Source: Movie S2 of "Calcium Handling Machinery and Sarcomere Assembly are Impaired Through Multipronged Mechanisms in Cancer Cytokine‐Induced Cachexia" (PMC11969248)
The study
The authors model cancer cachexia (muscle wasting) in culture by treating striated muscle cells with the pro-inflammatory cytokines TNF-α and IFN-γ, then examine contraction, calcium handling, sarcomere organization, proteins and gene expression. Most of the work uses mouse skeletal myotubes; some experiments use primary cells, including neonatal rat cardiomyocytes.

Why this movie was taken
It is part of the tests on primary striated muscle cells. It shows neonatal rat cardiomyocytes on coverslips in differentiation medium, with no electrical pacing mentioned. Left panel: control cells. Right panel: cells treated with TNF-α and IFN-γ (called CIC). The green is pseudocolour; no fluorescent reporter is mentioned for this movie, so brightness should not be read as a calcium or protein signal. Recorded at 15 frames/s and played at 20 frames/s; the file has 30 frames, some of them repeats, and no printed clock. Scale bar 50 µm (bottom right).

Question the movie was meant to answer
What spontaneous contractile movement, if any, do the cells in each panel show, and how do the two panels compare in extent, timing and coordination?

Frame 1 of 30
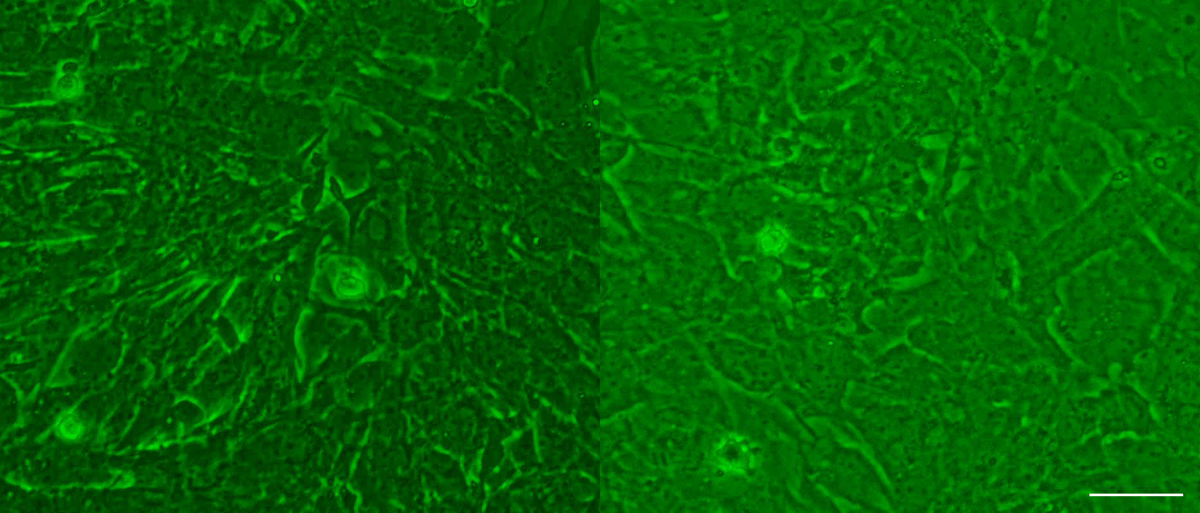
Neonatal rat cardiomyocytes are small contractile units that can beat without a nerve or pacing. In such cultures generally, some cells depolarize spontaneously, calcium enters and triggers further release from the sarcoplasmic reticulum, and myosin pulls on the actin of the sarcomeres until calcium is pumped away. Gap junctions pass the excitation on while adherens junctions transmit force, so a connected layer can twitch almost as one. TNF-α and IFN-γ could weaken any of these steps: in other work they alter calcium handling, induce nitric oxide synthesis and disturb sarcomeres. The movie therefore asks whether treated cells still beat, and whether together.

Both cultures are crowded, attached layers, so neighbours have the contact that coupling needs. The control cells form many slender, roughly parallel ridges that fan out from a central group of broader cells around a raised, rounded one, which suggests tension or alignment along shared axes. The treated layer looks flatter, with broad cells bounded by scattered curved edges and less common orientation, though different fields and contrast could explain some of this. Sarcomeres are not resolved, and non-muscle cells such as fibroblasts may be present. A single frame cannot show whether either layer is relaxed, contracting or quiescent.

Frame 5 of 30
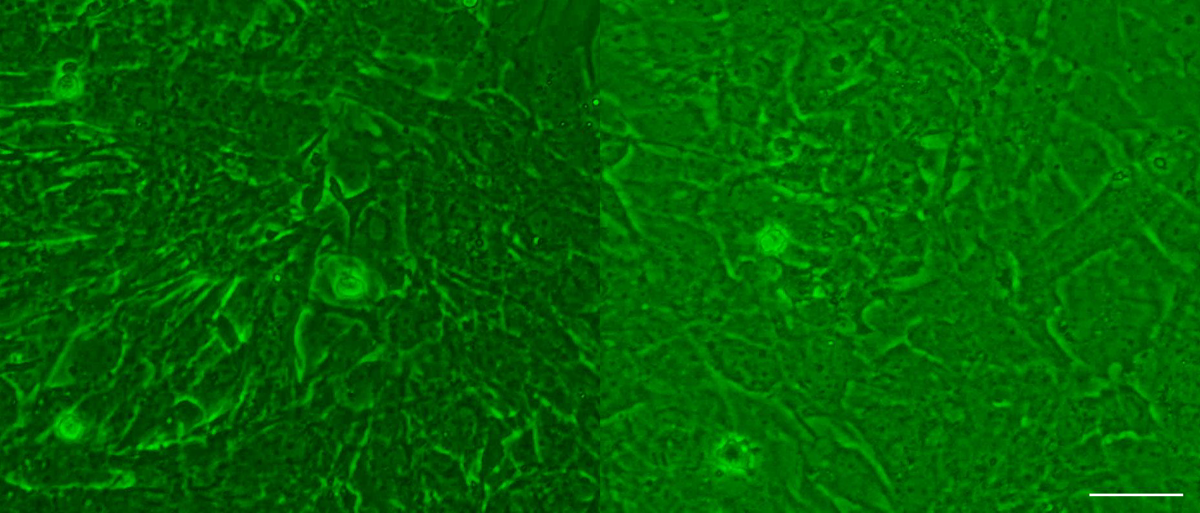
Neither layer visibly contracts in this interval. In the control culture, the slender ridges, the broad cells around the raised central cell and the small rounded cell beside the fan all keep their positions and shapes. The borders and rounded cells of the treated layer also stay in place.

The interval is at most about a quarter of a second, and less if repeated frames are included. Neonatal rat cardiomyocytes in other cultures often beat around one to a few times per second, so a pause this short fits the rest between beats. In that phase cytosolic calcium is low, troponin-tropomyosin limits myosin's access to actin, and pacemaking cells drift back toward threshold. That is an inference here, because neither calcium nor voltage is measured. The same stillness would also be seen in cells that do not beat at all, so it does not yet show any effect of TNF-α and IFN-γ. It does give both layers a still reference against which a later twitch can be judged.

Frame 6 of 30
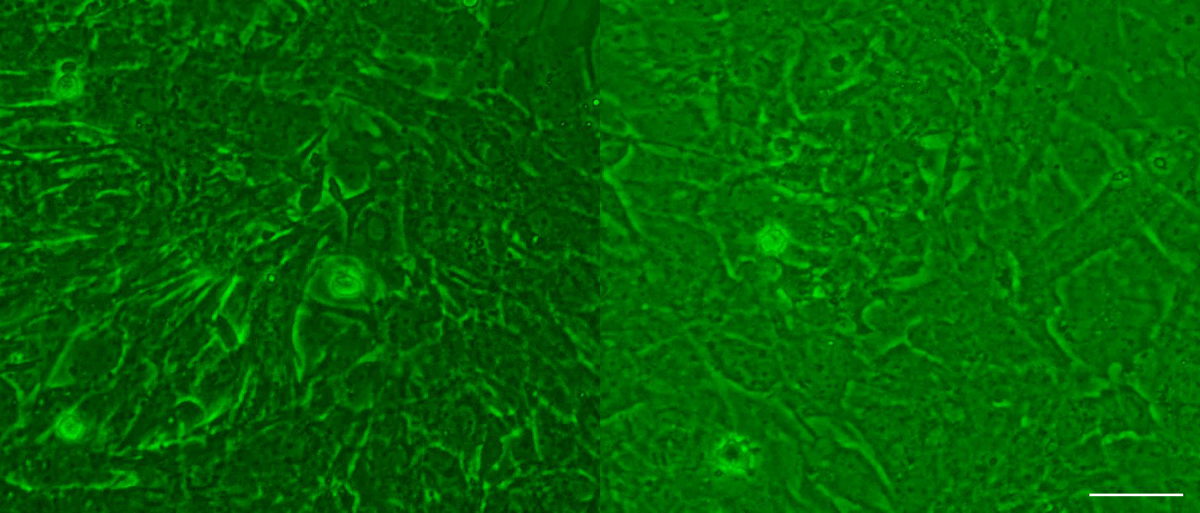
The control layer has begun a spontaneous contraction that involves much of the layer at once. Within one frame, about 70 ms, tissue on all sides of a granular group of cells at the inner end of the fan is drawn inward by 1 to 2.5 µm, so that group is probably a main site of shortening. The strip beside it moves farthest: a refractile particle there shifts about 3 µm toward the fan. The near corner of the raised central cell follows by about 3 µm, its rounded middle by 2 µm and its far edge by under 0.5 µm, so this cell is stretched rather than carried whole.

A second broad group, about 150 µm away beyond the central cell, moves about 2 µm along its own axis. Tissue between the two moves less than 0.6 µm, so the second is not simply towed by the first. Smaller groups near the margins move about 1 µm in other directions, while isolated rounded cells hardly move, which excludes stage drift.

This speed fits calcium-triggered myosin shortening, and separate groups starting together fits spread through gap junctions. In other neonatal rat monolayers excitation travels about 27 cm/s (PMC3564921) and would cross this field in one or two milliseconds, so the origin cannot be located. The treated layer stays still, but could be between beats.

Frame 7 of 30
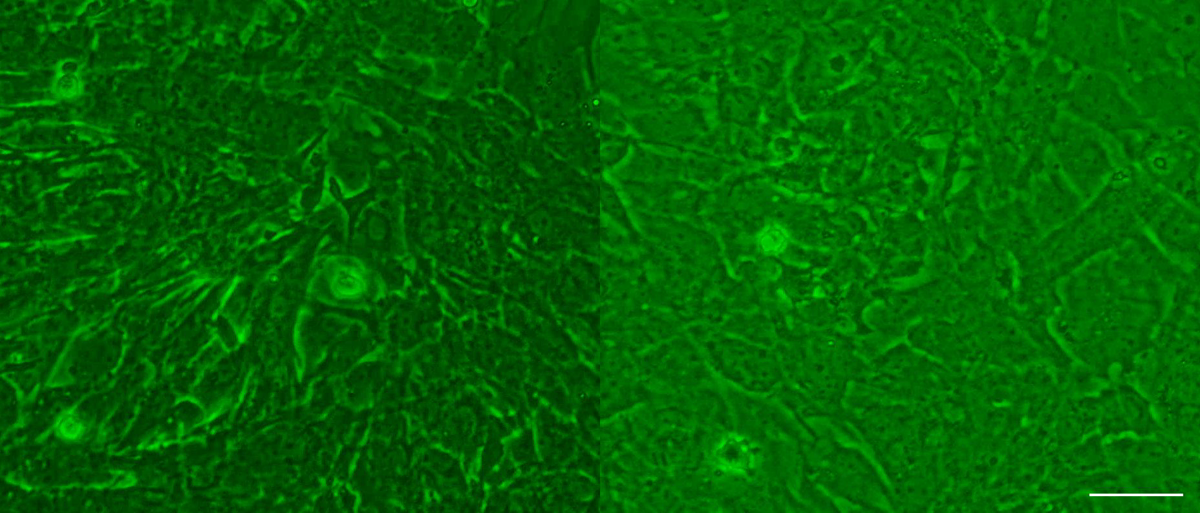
The control layer has begun to relax everywhere it contracted, so the twitch turned around within about 70 ms of its first appearance. The refractile particle and the central cell's near corner move back from the fan by about 1.6 µm, half of their shift, and the cell's rounded middle by about 1 µm. The inner ends of the nearest ridges give back about half a micrometre. The second broad group beyond the central cell and the smaller groups near the margins have also returned part way, with about 30 to 60% of their displacement left.

Relaxation in cardiomyocytes generally follows calcium removal by the SERCA pump and the sodium-calcium exchanger, which lets cross-bridges detach. Elastic recoil, probably from titin, stretched neighbours and adhesions, would then restore length. Separate groups reversing together fits one shared beat better than passive towing, although towing still explains the central cell's motion. The spread in how much displacement remains may mean that relaxation varies between cells. At this frame rate the true peak may fall between frames.

The treated layer shows no matching deformation, though it has been watched too briefly to exclude slower or out-of-phase beating.

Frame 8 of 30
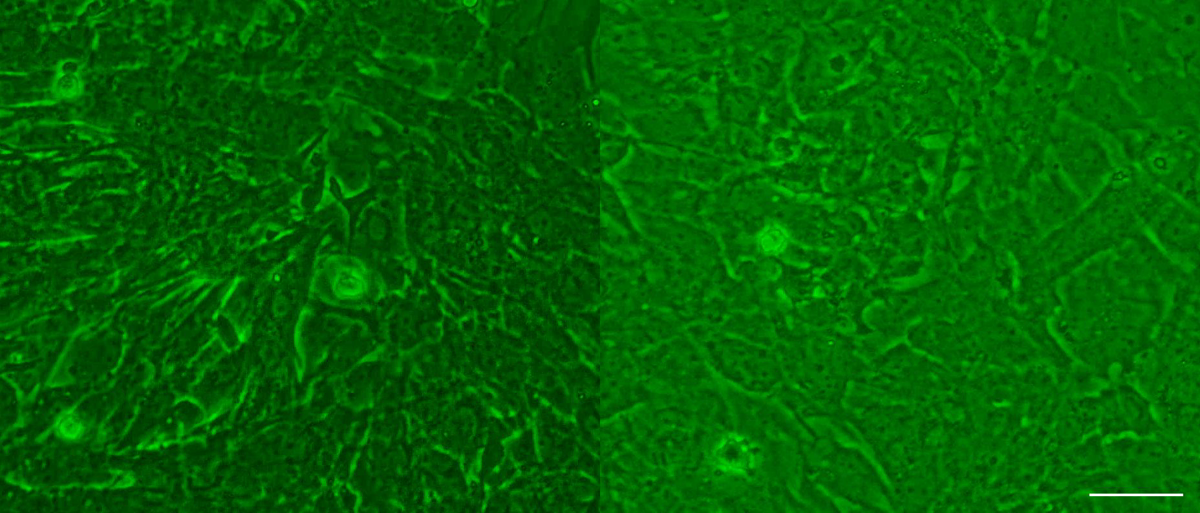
The control layer has almost completely relaxed, in every group that contracted. The refractile particle moves about another 1.4 µm away from the fan, to within about 0.3 µm of its resting place. The central cell slides back by a smaller amount, and the long border below it straightens as its upper end swings back around a fixed lower tip. That tip is probably held by substrate adhesion, so the border acts as a passive strap stretched and released by its neighbours. The second group beyond the central cell and those near the margins have about a tenth or less of their displacement left.

In this beat shortening appeared within one frame and recovery took two. Calcium in cardiomyocytes is generally released faster than it is removed, which would give that asymmetry, but one beat sampled at 15 frames/s cannot establish it. The return to nearly the same positions shows a reversible twitch, not a lasting contracture or cell migration.

The treated layer again shows no deformation during this control beat, but a longer cycle remains possible.

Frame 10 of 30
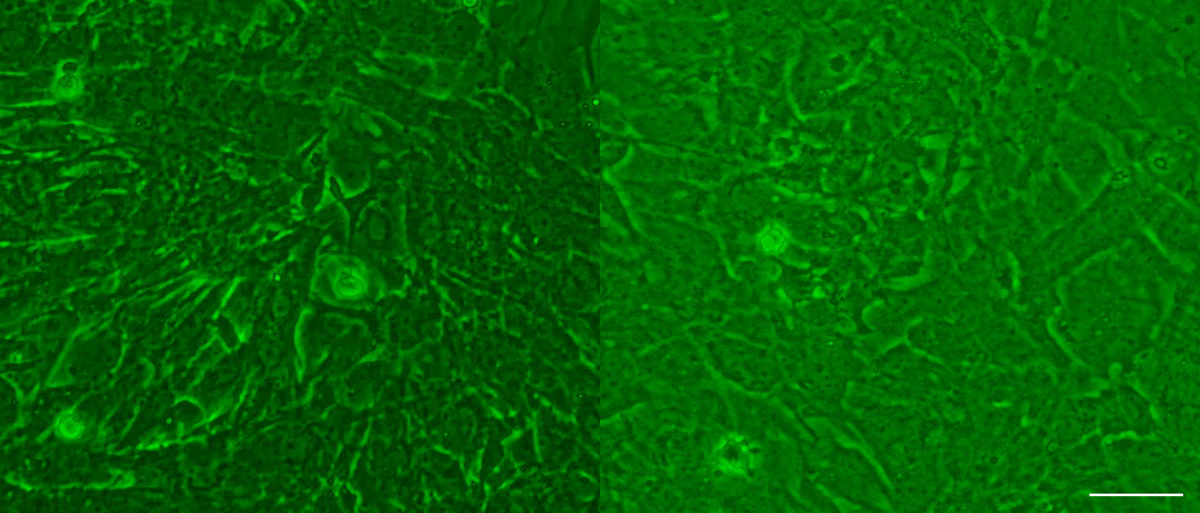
The control layer is at rest between beats. The refractile particle, the nearby ridges, the central cell and the second group beyond it hold their positions to within about 0.3 µm, so relaxation had essentially ended by frame 8. The visible twitch therefore fits within roughly 0.15 to 0.2 s, with uncertainty from the sampling rate.

The fast recovery followed by almost no motion suggests that most force-producing cross-bridges have detached and that elastic restoring forces are nearly balanced. Cytosolic calcium has probably fallen close to its diastolic level, while any pacemaking cells may be depolarizing toward threshold again, but neither is measured here. No group twitches again on its own, so this beat looks like a single coordinated event across widely separated cells.

The treated layer still shows no contraction. Both cultures are now still, so this interval alone does not distinguish them; the difference rests on the control beat just completed.

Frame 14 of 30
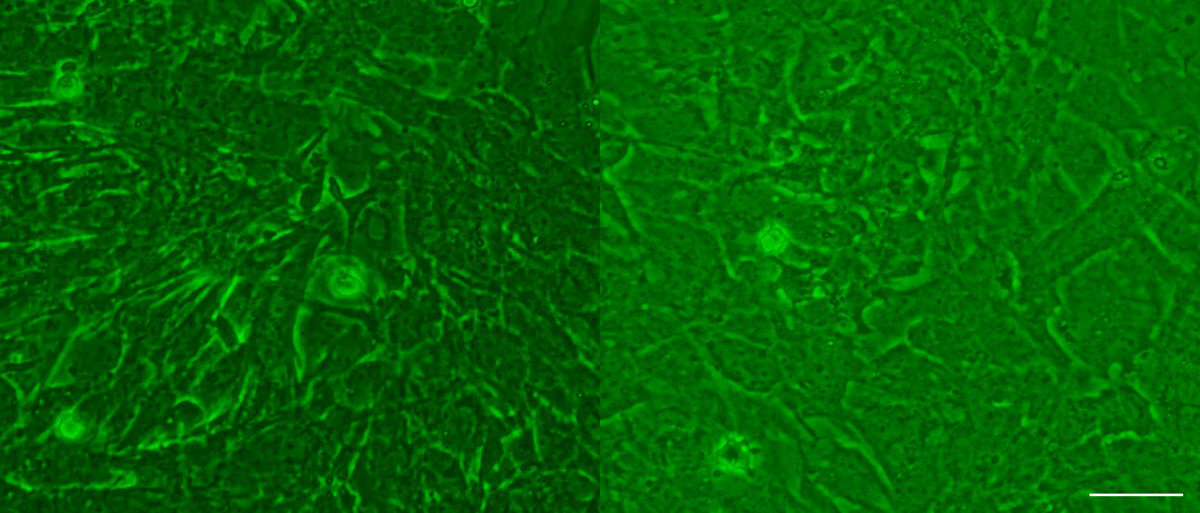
The control layer has started a second spontaneous twitch, so its cells beat repeatedly. They stay at rest until the last frame. Then the refractile particle shifts about 2 µm toward the fan, the central cell's near corner about 2.4 µm and its rounded middle about 1.2 µm. The upper end of the long border swings with them while its lower tip stays anchored. The particle is smeared along this direction, so it was probably still moving during the exposure.

The second group beyond the central cell and the smaller groups near the margins have started in the same frame and in the same directions as before. Each is at about half to two thirds of its first-beat displacement. Distant groups caught at the same stage of shortening suggest shared excitation through gap junctions, probably after pacemaking cells reached threshold again.

The onsets are eight frames apart, but two of those frames copy an earlier one, so the interval is about 0.4 to 0.5 s and the rate roughly two beats per second. One interval cannot establish regularity.

The treated layer has stayed still throughout a full control cycle, so beating at a similar rate and visible size is now unlikely in this field; slower or much weaker beats remain possible.

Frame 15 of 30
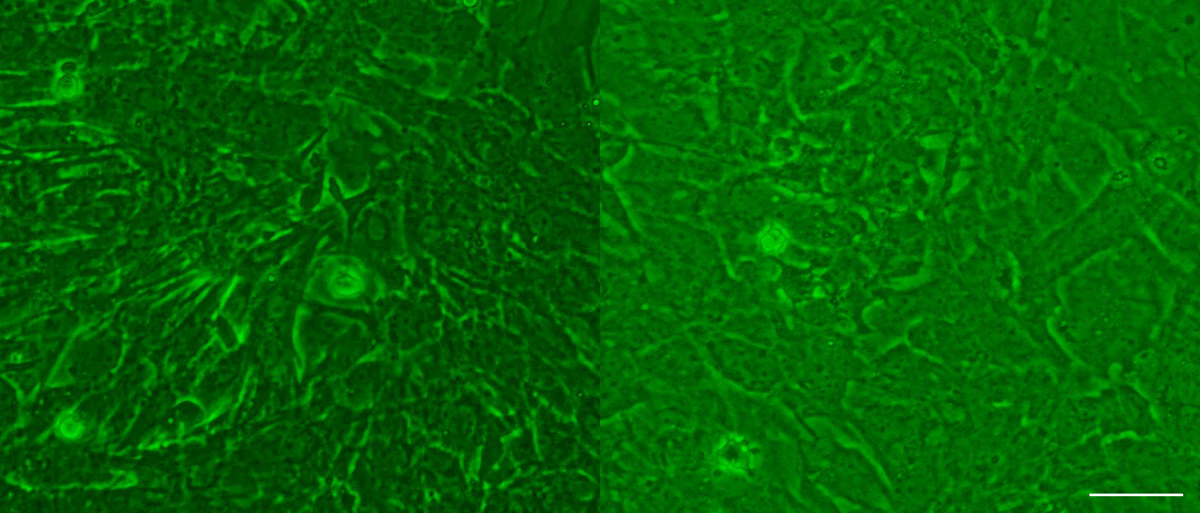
The control layer is completing the shortening phase of its second twitch. The refractile particle, smeared in the previous frame, moves another 1 to 1.4 µm toward the fan and is now nearly round, so the tissue around it has probably slowed near peak shortening. The central cell's near corner and rounded middle each add only about half a micrometre, and its far edge does not follow. Its total shift therefore falls from about 3 µm at the corner to almost nothing at the far edge, as expected if neighbours tow one side of it. The lower tip of the border below remains anchored. The second group beyond the central cell and the groups near the margins also shorten further, to mostly about 80% of their first-beat displacement.

Myosin is probably near a balance here, its force matched by stretched neighbours and adhesions while calcium begins to fall. The particle's total shift, about 3 µm, resembles the first beat, which suggests similar strength. Here shortening spans two frames instead of one, most likely because the camera caught this beat midway, so one-frame timing should not be over-read.

The treated layer again shows no deformation.

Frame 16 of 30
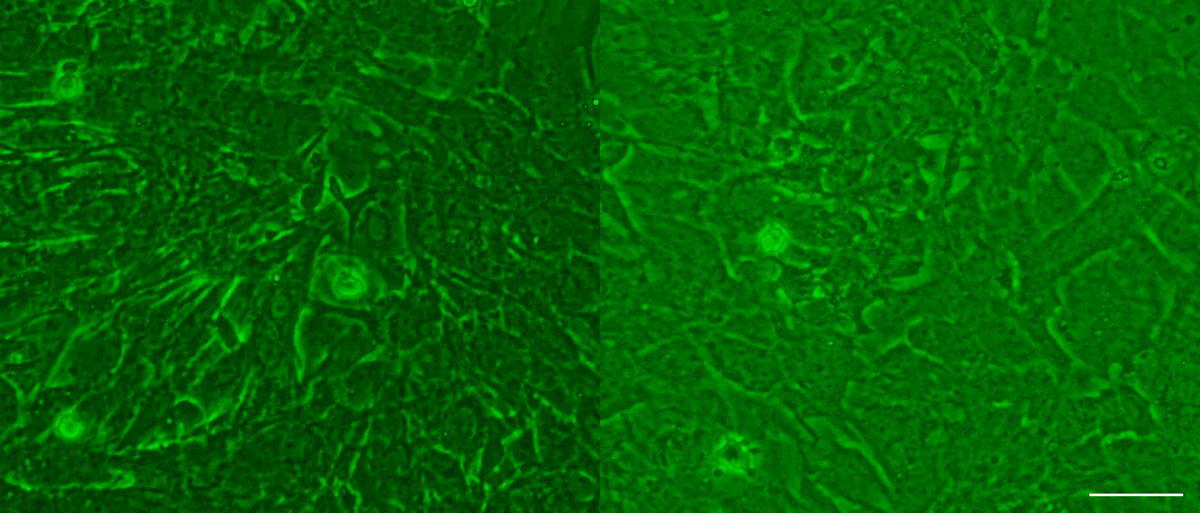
The control layer is relaxing from its second twitch, and much of the recovery falls within one frame, about 70 ms. The refractile particle moves nearly 3 µm away from the fan, undoing most of its shift, and the central cell's near corner retracts by 2 to 3 µm. The cell's rounded middle moves back about 1.5 µm, the inner ridge ends about 1 µm, and the outer parts of the ridges hardly move. Because the particle moves more than the ridge ends, the strip between them lengthens, so it had been shortened. The central cell shortens again between its moving corner and still far edge, so it had been stretched. Calcium removal and cross-bridge detachment probably let the strip yield while the stretched cell recoils.

The second group beyond the central cell and the smaller groups near the margins return in the same frame, with mostly 10 to 20% of their displacement left, so the separate groups relax together as well as contract together. This beat shortened over two frames and recovered mostly in one, the reverse of the first, so the sampling rate does not resolve whether shortening is faster than relaxation.

The treated layer stays still through this second control twitch.

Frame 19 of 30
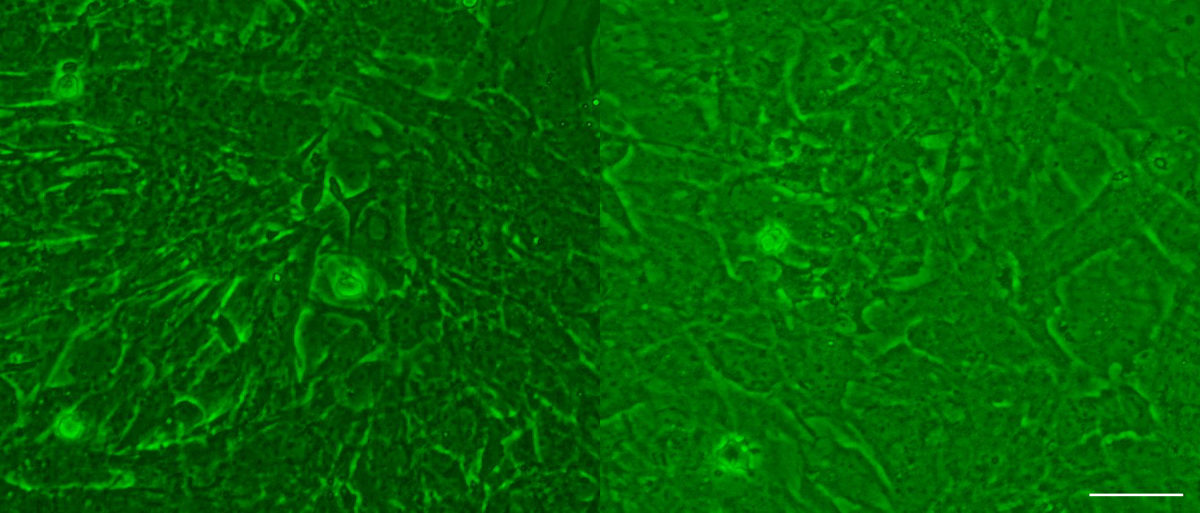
The control layer finishes relaxing from its second twitch and returns to rest. The refractile particle moves at most about another half micrometre away from the fan and then stops. The nearby ridges and the border below the central cell hold their positions to within a fraction of a micrometre. Nearly all the recovery had therefore happened by the previous note, and only a small tail remained. That tail is probably the last cross-bridges detaching while stretched adhesions and neighbours settle.

From first movement to rest, this beat takes roughly 0.2 to 0.3 s, similar to the first given the sampling. The same structures return to nearly the same places, so two beats have left no visible residual shortening, which suggests that the cells relax effectively between them. If the rhythm is regular, a third twitch should begin about 0.5 s after the second, which would test whether one pacemaking source drives this group.

The treated layer remains still, now through two complete control beats.

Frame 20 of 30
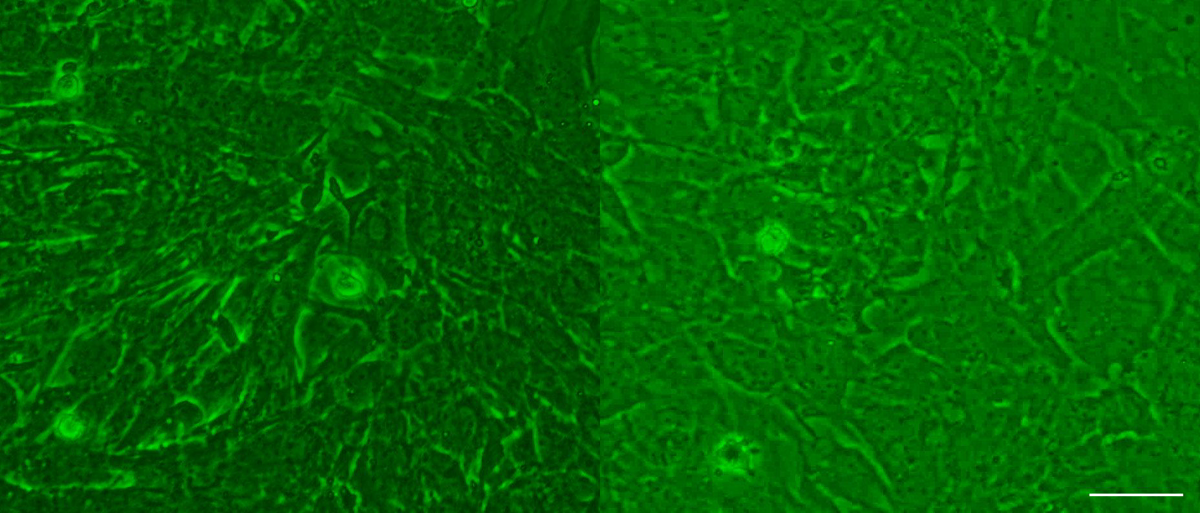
The control layer is at rest between its second twitch and any third. The refractile particle, the inner ridge ends, the central cell's corner and the border below it all hold their positions, with no shift larger than frame-to-frame flicker. The small relaxation tail noted just before has therefore ended. Cross-bridge force is probably low and balanced by elastic tension, while any pacemaking cells drift back toward threshold, though neither is measured here.

This stillness does not count against a regular rhythm. The first two onsets were eight frames apart, so an equally spaced third would begin around frame 22, within any uncertainty from repeated frames. The absence of an early or partial twitch also gives no sign of a second, independently timed group in this part of the layer.

The treated layer also remains still, but with both cultures quiet this interval adds little to the comparison.

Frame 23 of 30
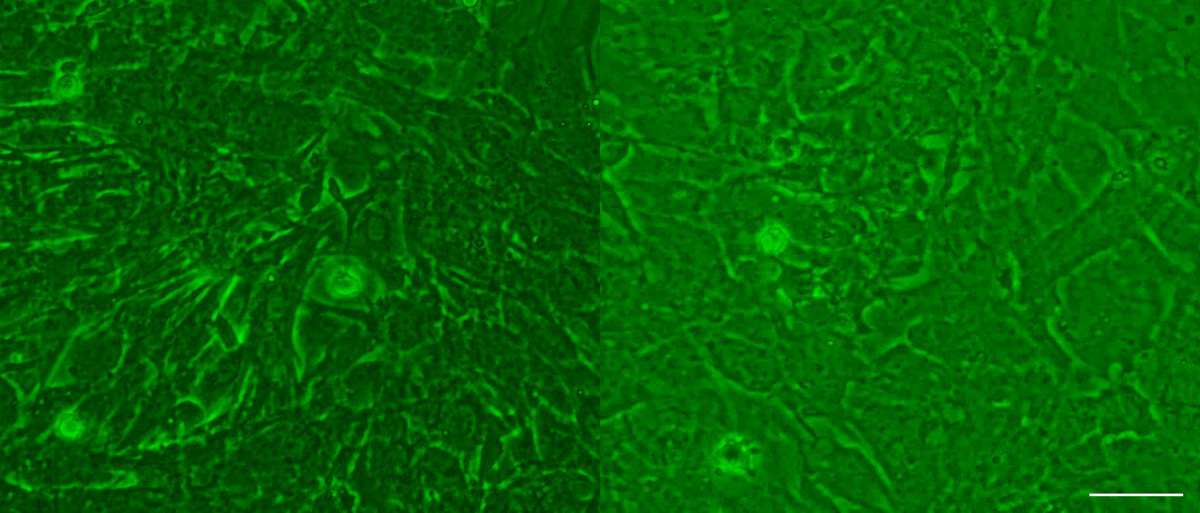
The control layer has begun a third spontaneous twitch, and again the whole set of groups takes part. No new image is recorded between frames 20 and 23, so the onset lies somewhere in that gap. It comes nine frames after the second onset, or seven if copied frames are left out, against eight or six before. The second twitch was caught midway and this one is near full size, so the two intervals could be equal. This favours one steady pacemaking source, though two intervals are few.

The refractile particle moves about 3 µm and the upper end of the anchored border about 2.6 µm toward the fan. The particle is sharp, so shortening has probably slowed near its peak. The nearest ridge ends follow by only about 1 µm, so the strip between them and the particle loses about 2 µm of roughly 19 µm. The central cell's near corner is drawn out about 3 µm while its far edge hardly moves. This suggests active myosin-driven shortening in and around the strip and passive stretch of the central cell. The second group beyond that cell again moves about 2 µm along its own axis, close to its displacement in the first beat.

The treated layer stays still during this third control beat, making visible beating at a similar rate still less likely in this field.

